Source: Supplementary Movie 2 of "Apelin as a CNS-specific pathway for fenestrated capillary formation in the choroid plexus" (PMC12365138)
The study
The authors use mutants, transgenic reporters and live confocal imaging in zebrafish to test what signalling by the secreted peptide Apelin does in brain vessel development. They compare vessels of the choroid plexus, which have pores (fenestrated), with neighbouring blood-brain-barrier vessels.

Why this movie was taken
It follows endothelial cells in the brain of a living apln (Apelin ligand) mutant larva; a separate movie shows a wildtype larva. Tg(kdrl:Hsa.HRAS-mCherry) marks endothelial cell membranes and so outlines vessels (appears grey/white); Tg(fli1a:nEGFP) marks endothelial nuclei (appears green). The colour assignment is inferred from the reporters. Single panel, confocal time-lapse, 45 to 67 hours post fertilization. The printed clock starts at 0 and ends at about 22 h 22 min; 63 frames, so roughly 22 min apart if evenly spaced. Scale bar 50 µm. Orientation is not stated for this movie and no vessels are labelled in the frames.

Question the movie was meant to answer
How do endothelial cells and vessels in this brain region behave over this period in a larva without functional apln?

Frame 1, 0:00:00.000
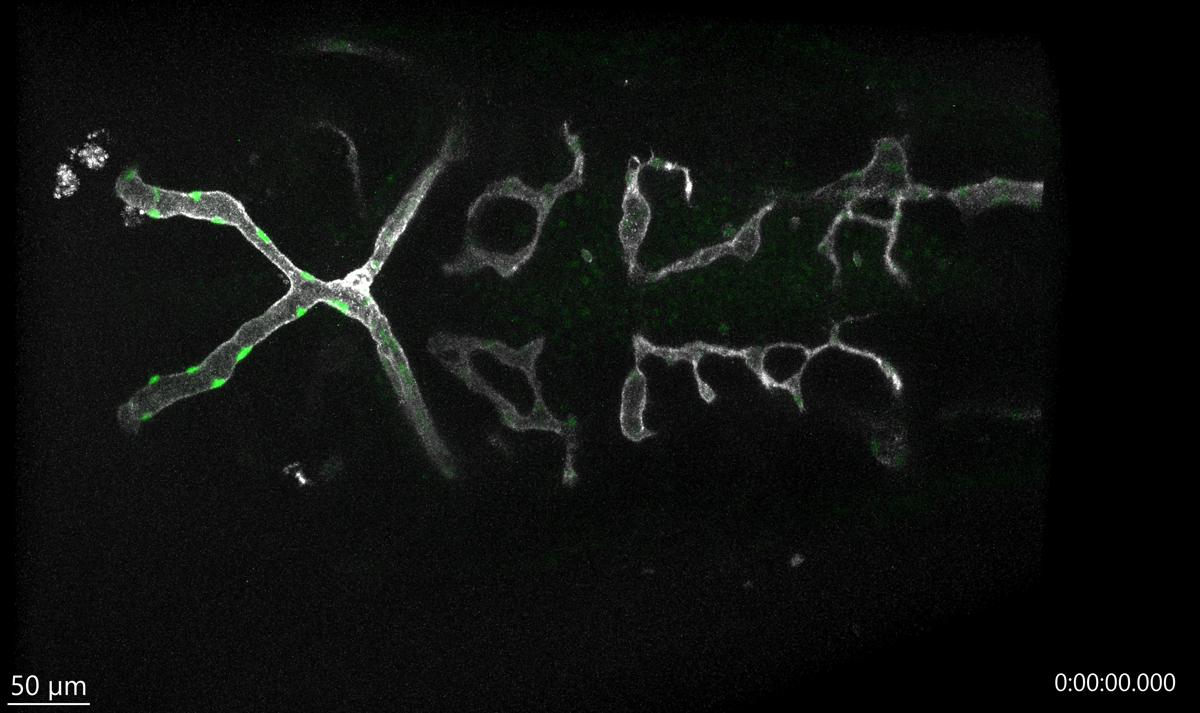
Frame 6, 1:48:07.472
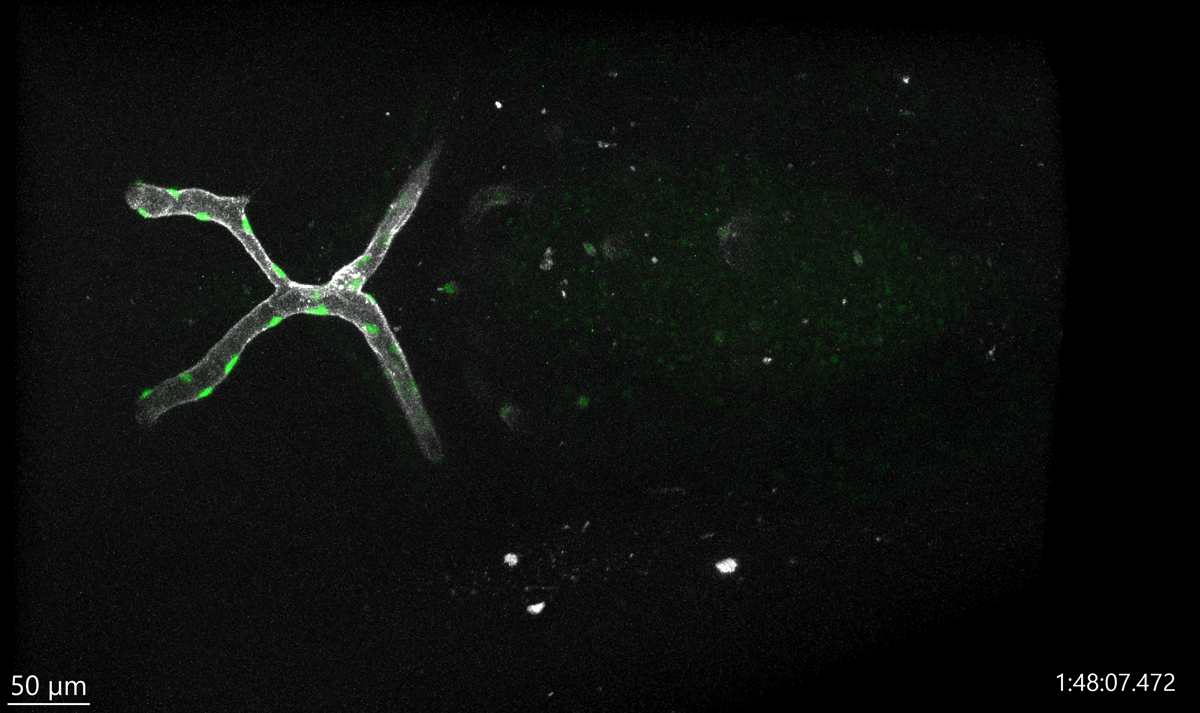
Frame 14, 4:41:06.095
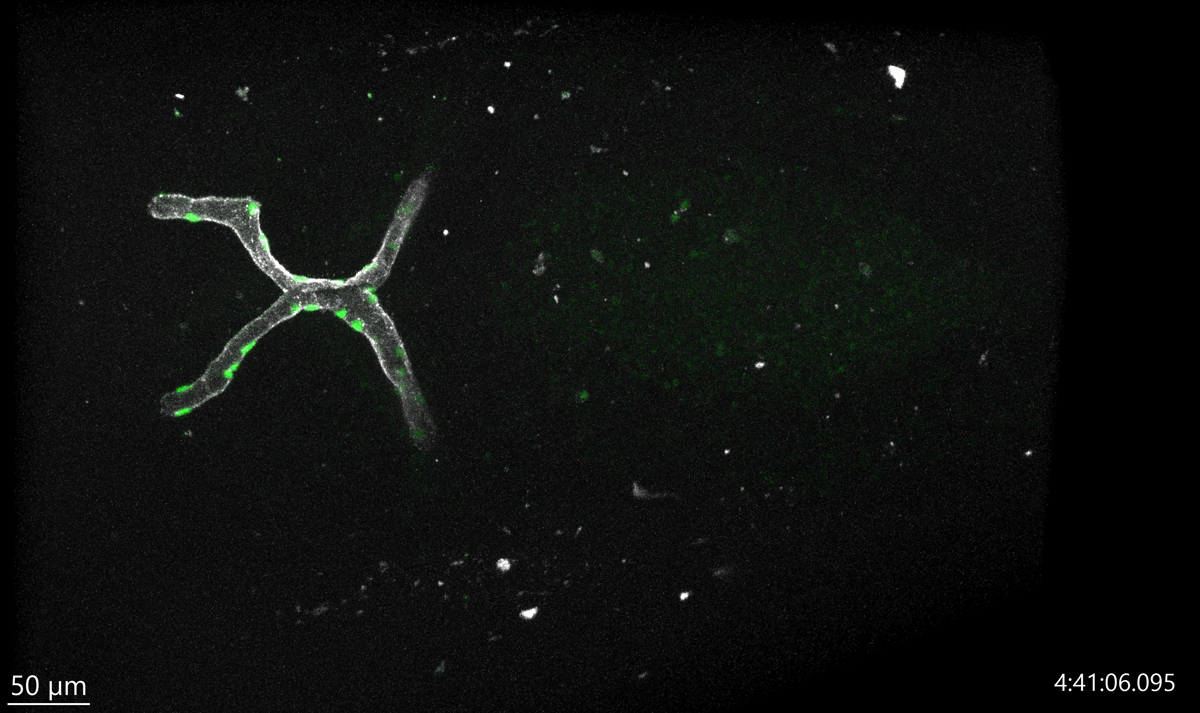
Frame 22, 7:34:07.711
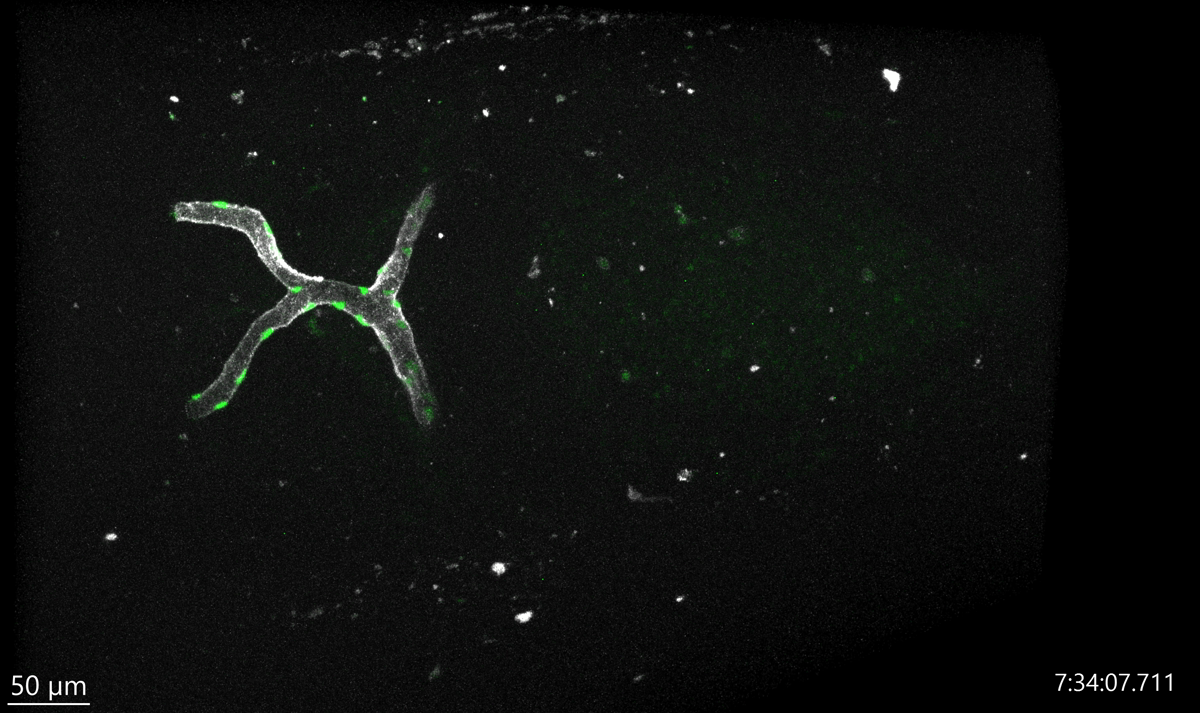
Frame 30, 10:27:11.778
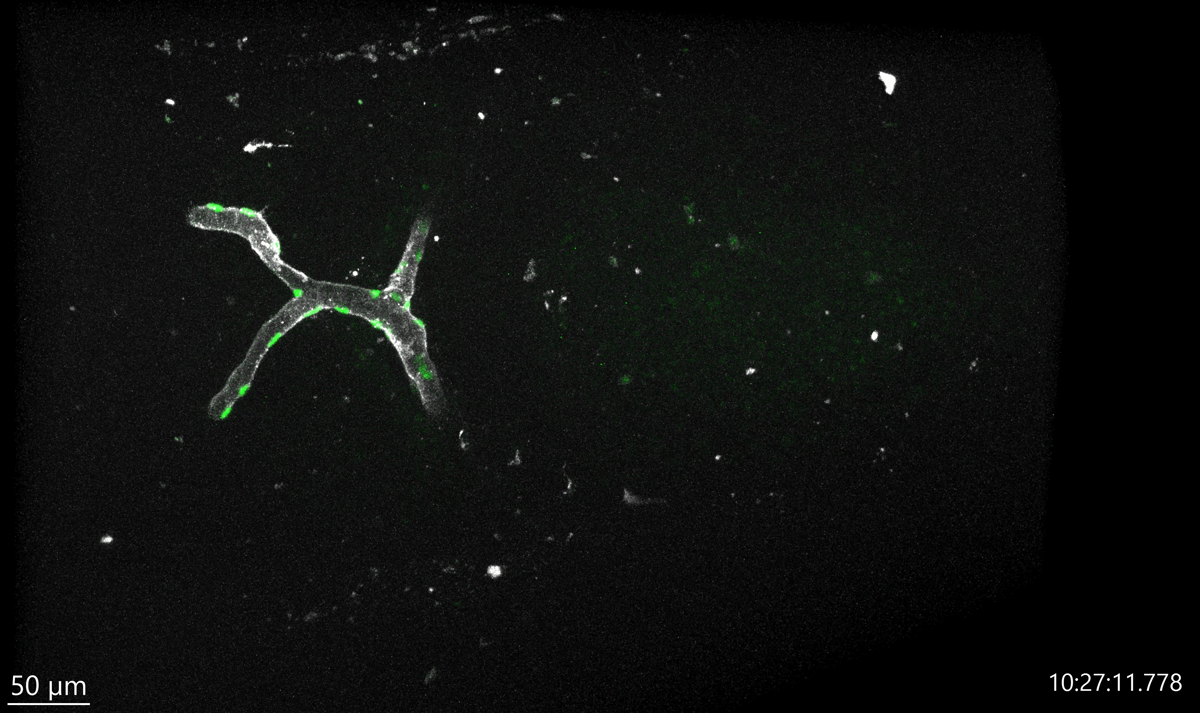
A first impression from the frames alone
The same vessel site swells, smooths and swells again, as if outgrowth were attempted and aborted. One spot shows crowded membrane (0:00 to 1:48), a rounded ring (2:31 to 2:53), a smooth wall (3:36 to about 6:50), crowding and a ring again (9:22 to 16:35), a brief dense mass (16:57), then a broad rounded profile holding nuclei. The notes treat these mostly one at a time. Recurrence at one site suggests a local instability: cells gathering without escaping, repeated outpouching, or a tube kinking as tissue tilts. The site is near the normal DLV origin, so failed emigration is possible but unproven.

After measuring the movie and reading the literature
A vein junction swells twice without sprouting
In the one filmed fish larva lacking Apelin, the brain-vein junction where a new vessel normally sprouts swelled, smoothed, then swelled again and stayed swollen, with no visible sign of a sprout and no proof that Apelin loss is the cause.

What cannot be tested comes first. There is one mutant movie, no depth data and no cell labelling, so neither the cause nor a link to Apelin can be shown.

The base of the bent MCeV does change shape, in two swellings. The first lasts frames 1-9: a membrane-rich, widened base that rounds up and disappears. The wall is smooth from about frame 10 to 18. The second begins near frame 20, shows a ring at 26-27, wrinkles, and becomes a lasting dome by frame 32. The later nucleated profile is its continuation. The dense mass at 16:57 lasts one frame and is probably a passing bright object.

The two swellings differ. In the first, the bulge merges forward into the trunk. Of five nuclei tracked from near the site, two ended well forward of the junction and three stayed within 10 µm of their starting offset. I first read this as rerouting toward the MsV, as published for Vegf crispants. The control weakens that: nuclei already in the anterior trunk also moved forward in 4 of 4 mutant and 5 of 5 wildtype tracks. Forward movement is ordinary here.

In the second swelling, nuclear area at the site rises from 82 to 161 µm², with no lasting rise in the one wildtype movie. But peak counts were noisy, only one late track began near the site, and brightness depends on depth. Gathering of cells is possible, not demonstrated.

Geometry explains part of the look. Visible MCeVs shorten until about frames 30-33 and recover in both larvae, and wildtype junctions show rings and a rounded cap. Rings alone are not mutant-specific.

Aborted outgrowth is not supported. I saw no posterior spike at the site, while the same view shows a filopodial sprout in wildtype at once. Brief attempts between 22-minute frames are not excluded.

The paper reports failed sprouts and normal MCeVs and MsVs. Its stills show the bright base without comment. Other mutants pictured at 72 hpf look fairly smooth, though some in Fig. 2a look lumpier, so the dome may be particular to this larva.

The best reading is ordinary remodelling of a junction, with projection exaggerating the rounding. What remains is a small lead: one mutant junction that gains nuclear area over hours without sprouting.

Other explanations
Attempted and aborted outgrowth (12%). For: this is the DLV origin. Against: no posterior spike or filopodium at the site in any frame viewed, while the same view finds a filopodial DLV sprout in wildtype from frame 1. Not excluded at 22-minute intervals.
Cells diverted to the MsV because the DLV is missing (8%). For: published rerouting in Vegf crispants; 2 of 5 nuclei went forward. Against: wildtype trunk nuclei move forward too, 5 of 5.
Purely projection or z-window effect (13%). For: shared shortening curve and wildtype rings. Against: membrane excess in swelling 1, nuclear area rise in swelling 2. Nuclear area is itself depth-sensitive, so this stays open.
Normal merging of the MCeV with the mesencephalic artery (4% as main cause). For: reported over this period; wildtype shows two parallel tubes. Not tested in the mutant.
Cell division or rounding (3%). Two parallel nuclear bars at frames 51-53; but the ring precedes them by hours.

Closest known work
Nearest: PMC13078597 (opened, passages; J Neurosci 2026). MCeV cells near the DMJ supply the DLV; in vegfab;vegfc crispants lacking it, photoconverted MCeV cells contribute more to the MsV; MCeV and MtA intermingle. Same: site and missing DLV. Differs: Vegf rather than Apelin; cells were labelled, which this movie cannot do. Left as new here: only the two-step shape change and nuclear area rise in one apln mutant.
PMC7567607 (opened, passages; eLife 2020): Apelin-signalling-deficient cells stay in the dorsal aorta; sprouts slow, blunt, short of filopodia. Same: failure to leave the parent vessel. Differs: trunk vessels.
PMC7840183 (opened, passages; eLife 2021): DLV lost in Vegf mutants, neighbours spared; no swelling in the passages read.
PMC12365138: source paper (opened).
PMC11225789 (abstract only): neural Apelin directs tip cells.

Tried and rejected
My earlier claim that the first bulge emptied by rerouting to the MsV was narrowed: the wildtype control tracked afterwards shows the same forward trunk movement. Skeleton-based site finding failed late because other vessels and debris joined the mask. Counts of nuclear peaks within 15 µm were noisy: mutant mostly 1-5 with no steady rise until frames 51-62, wildtype 0-4. One script failed on a missing module. Real axial compression of the MCeV was not accepted, since wildtype shows the same curve. The mutant upper-vessel length has a debris jump near frame 40.

